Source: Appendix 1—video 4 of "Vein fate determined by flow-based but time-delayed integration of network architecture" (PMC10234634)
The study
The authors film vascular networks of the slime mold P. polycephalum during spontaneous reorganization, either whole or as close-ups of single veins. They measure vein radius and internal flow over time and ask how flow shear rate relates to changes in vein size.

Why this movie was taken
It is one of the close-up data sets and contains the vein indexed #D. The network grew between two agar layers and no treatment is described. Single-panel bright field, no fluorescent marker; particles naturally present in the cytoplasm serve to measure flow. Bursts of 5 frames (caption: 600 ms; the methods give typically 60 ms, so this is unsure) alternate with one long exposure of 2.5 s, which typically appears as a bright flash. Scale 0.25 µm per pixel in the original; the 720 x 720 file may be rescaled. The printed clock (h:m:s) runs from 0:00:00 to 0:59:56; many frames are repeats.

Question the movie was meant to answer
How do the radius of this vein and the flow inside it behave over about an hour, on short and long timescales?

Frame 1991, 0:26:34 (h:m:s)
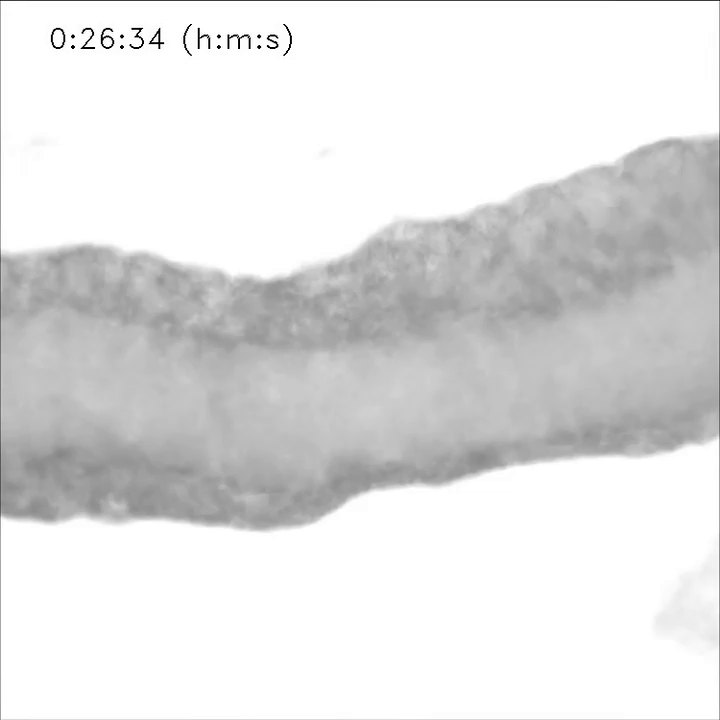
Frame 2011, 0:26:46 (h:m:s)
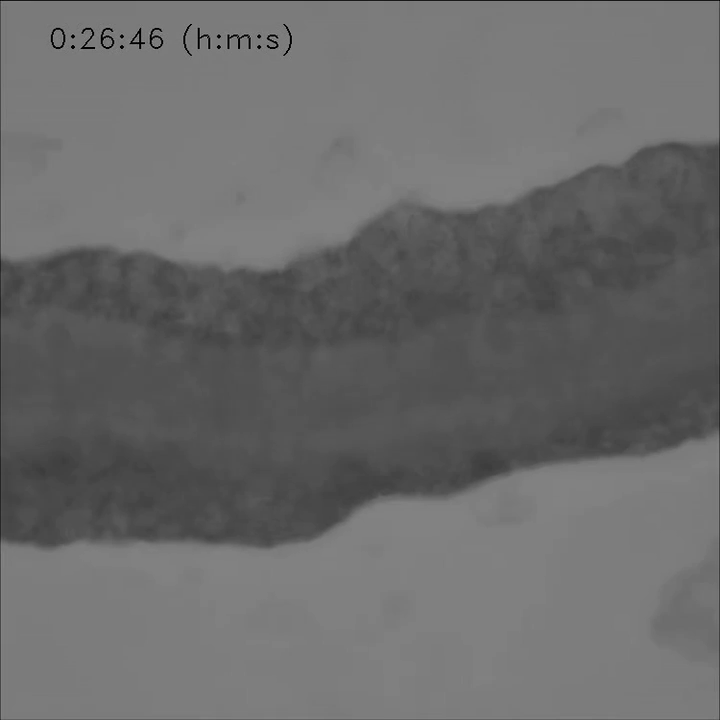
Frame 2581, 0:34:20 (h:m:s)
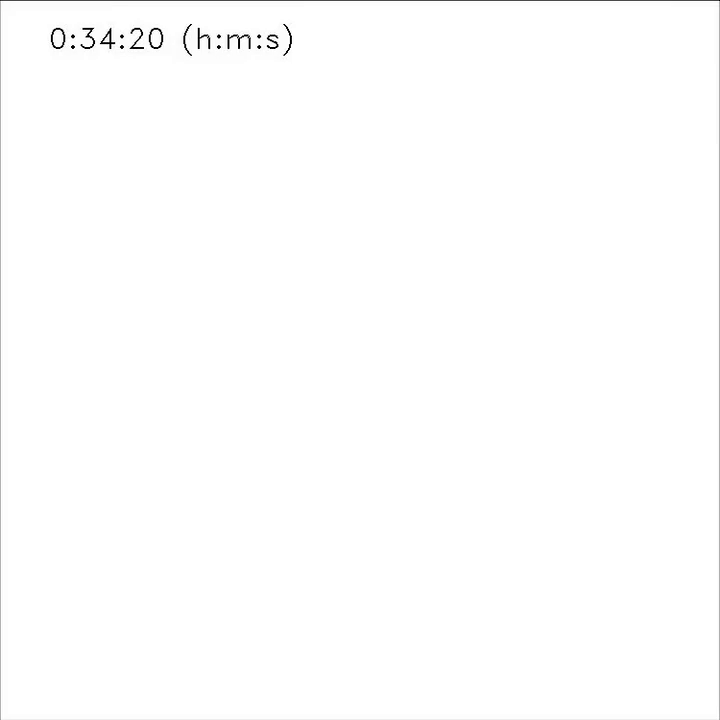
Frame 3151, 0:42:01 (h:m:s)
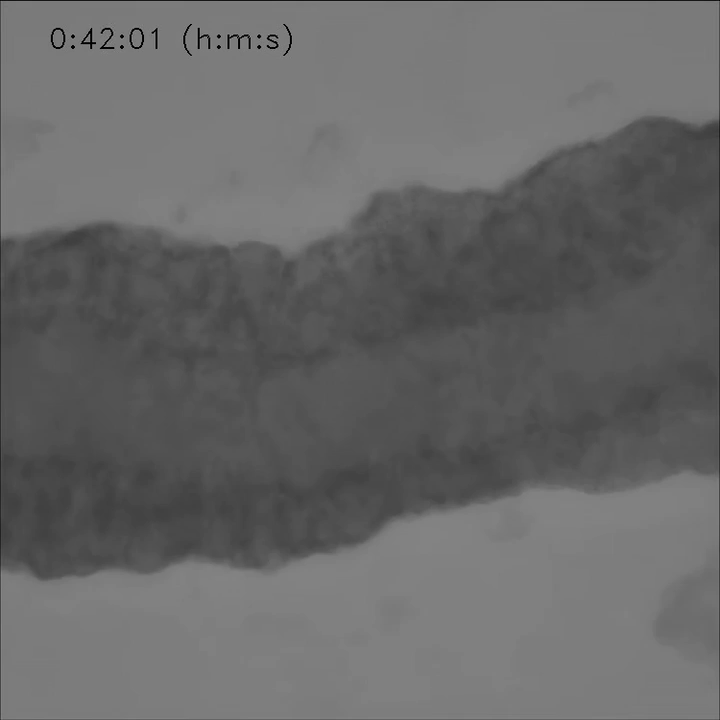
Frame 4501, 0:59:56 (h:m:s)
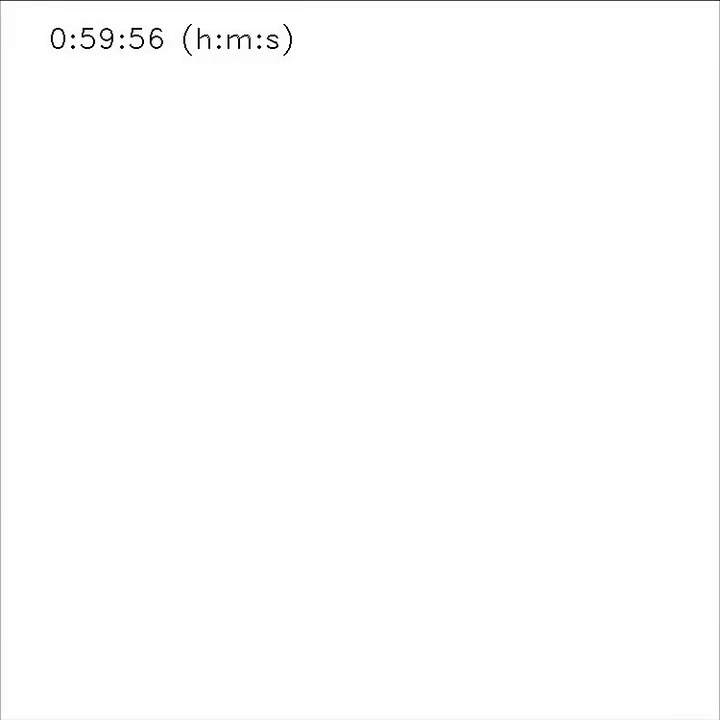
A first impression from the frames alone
Inner channel and outer tube trace a loop: the lane closes while the tube is wide and reopens while it shrinks. Seen in the sheets and recorded in the notes: at a steady wide outer diameter (about 35-42 min) the lane narrows by about 20-25%. It fills only about a quarter of the tube near 50 min, then reopens to more than a third by 59:30 while the tube still shrinks. The same outer width therefore occurs with different lane widths. Inference: channel size and tube size are two separate variables, perhaps set by sol-gel exchange and by cortical tension respectively, with one lagging the other. A single outer radius would then be an incomplete state variable. Slower flow could make the lane rim look granular and exaggerate the closure.

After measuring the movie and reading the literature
Slime mold channel narrows while its tube stays wide
In one slime mold vein the clear central channel shrank to about half its width while the outer tube was about as wide as before, at the same time as internal flow nearly stopped, and it partly widened again when flow came back.

A Physarum vein is a tube of stiff cytoplasm with fluid cytoplasm streaming through its middle. The first reader proposed that the stream's lane and the outer tube change separately. In 2 of 3 veins I could measure, they do; in the third they move together.

What could not be tested comes first: whether the margin is gel, how deep the lumen is, and whether lost flow lets the lane close or a closing lane chokes flow.

The tube pulses every two minutes, so single frames mislead. I compared whole cycles and frames of equal outer width and phase. At about 277 pixels across, vein #D at 28 minutes has a broad clear lane; at 48 minutes, equally wide, the lane is roughly half as broad. Dark rims, read by eye, give about 135 against 60 pixels on the left and 140 against 75 on the right, where the tube is slightly narrower the second time. Texture on the left gives 155 pixels at 36 minutes, 124 at 42, 53 near 51 and 88 near 59. Debris sharpness is stable.

Not everything agrees. The texture trace on the right jumps and shows no consistent loop. Left texture differs little at middle widths until 47 minutes, and left motion width rises at 42-45 minutes.

The requested motion test shows a narrower lane at equal outer width in both windows. Yet core motion falls to 0.11-0.15 at 45-49 minutes, against 0.04 in the wall, and returns by 53-55. The lane is narrowest when flow has nearly stopped, where stagnant fluid and gel look alike. Part of the minimum may be appearance. Rims travelling inward while the core still moves argue that it is not all appearance.

In #C the outer width stays at 197-220 pixels while rim distance goes 50, 82, 60, 94, correlating with core motion at about 0.7 over 17 bins, though its narrowest bin is not its stillest. In #B, with strong flow, lane and tube widen together. #E-G could not be traced and #K shows no separable wall.

The leading account is flow-linked exchange between liquid core and gel margin; it is inferred. Assigning tube size to cortical tension is untested.

The paper plots this vein's swelling and falling shear with one radius and calls it unclassifiable. I found no separate channel width in what I read. That flow makes channels and that gel and liquid interconvert is in print. This is a measured case of a known kind, with a practical point: shear uses the cube of the radius, so the choice of radius matters.

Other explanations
1. Stagnant fluid merely looks granular. For: core motion near the wall level at 45-49 min, so unmoving sol and gel look alike; left texture separates from the growth phase mainly after 47 min, when flow is lowest. Against: dark rims move inward progressively with a clear lane still between them, and left texture narrowing starts by 38-42 min when motion is well above wall level. About 0.22 as main cause.
2. Closure comes first and chokes the flow. Not separable from the preferred account: no lag test was made and 2-min bins are coarse. About 0.15.
3. The lumen changes shape out of plane between the agar layers. For: single projection. Against: a deeper lumen does not predict loss of flow. About 0.08.
4. Focus or exposure. For: exposure change at 26:27, edge steepness drift. Against: debris sharpness stable; frames at 28 and 48 min share the later exposure. About 0.04.
5. Contraction-phase sampling. Against: cycle means and frames matched for width and phase agree. About 0.01.

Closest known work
Nearest opened: PMC6478327 (passages). In Physarum mesoplasmodia internal veins lack membranes, 'channels are created by pressure-driven flow', and endoplasm and ectoplasm interconvert. Same principle; different morphotype, a lumped model, and no hour-long channel and tube measurement in the passages read.
PMC10234634 (source, opened): loops of radius against shear, same vein and flow decline; one radius only.
PMC10667701 (passages): tubes have a gel outer part and softer inner part that exchange by sol-gel transformation (citing Kamiya 1959); background statement.
PMC3734023 (search abstract only, a check, not opened): amoeba actomyosin whose sol-gel state is regulated by shear rate.
Flow-induced channel models for Physarum are recalled from memory only; my search returned none.
Left as new: the measured separation of channel and outer width over an hour in #D, with a second case (#C) and a coupled case (#B).

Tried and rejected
Fixed decorrelation thresholds for lane width: collapsed when flow was weak. Speeds from 6.4-s gaps with a wide lag search: mostly zero-lag matches, unusable. Right-window texture loop: edge jumps and no consistent hysteresis; reported as contrary, rims used instead. Cycle-later matching: agrees with little exchange near 45-50 min but too noisy for width, and a reversible shuttle could also restore the match. Tracing #E-G: centring caught neighbouring dark areas. Focus drift: debris sharpness stable. Not run: lag between flow loss and closure, full-rate PIV, six other movies.

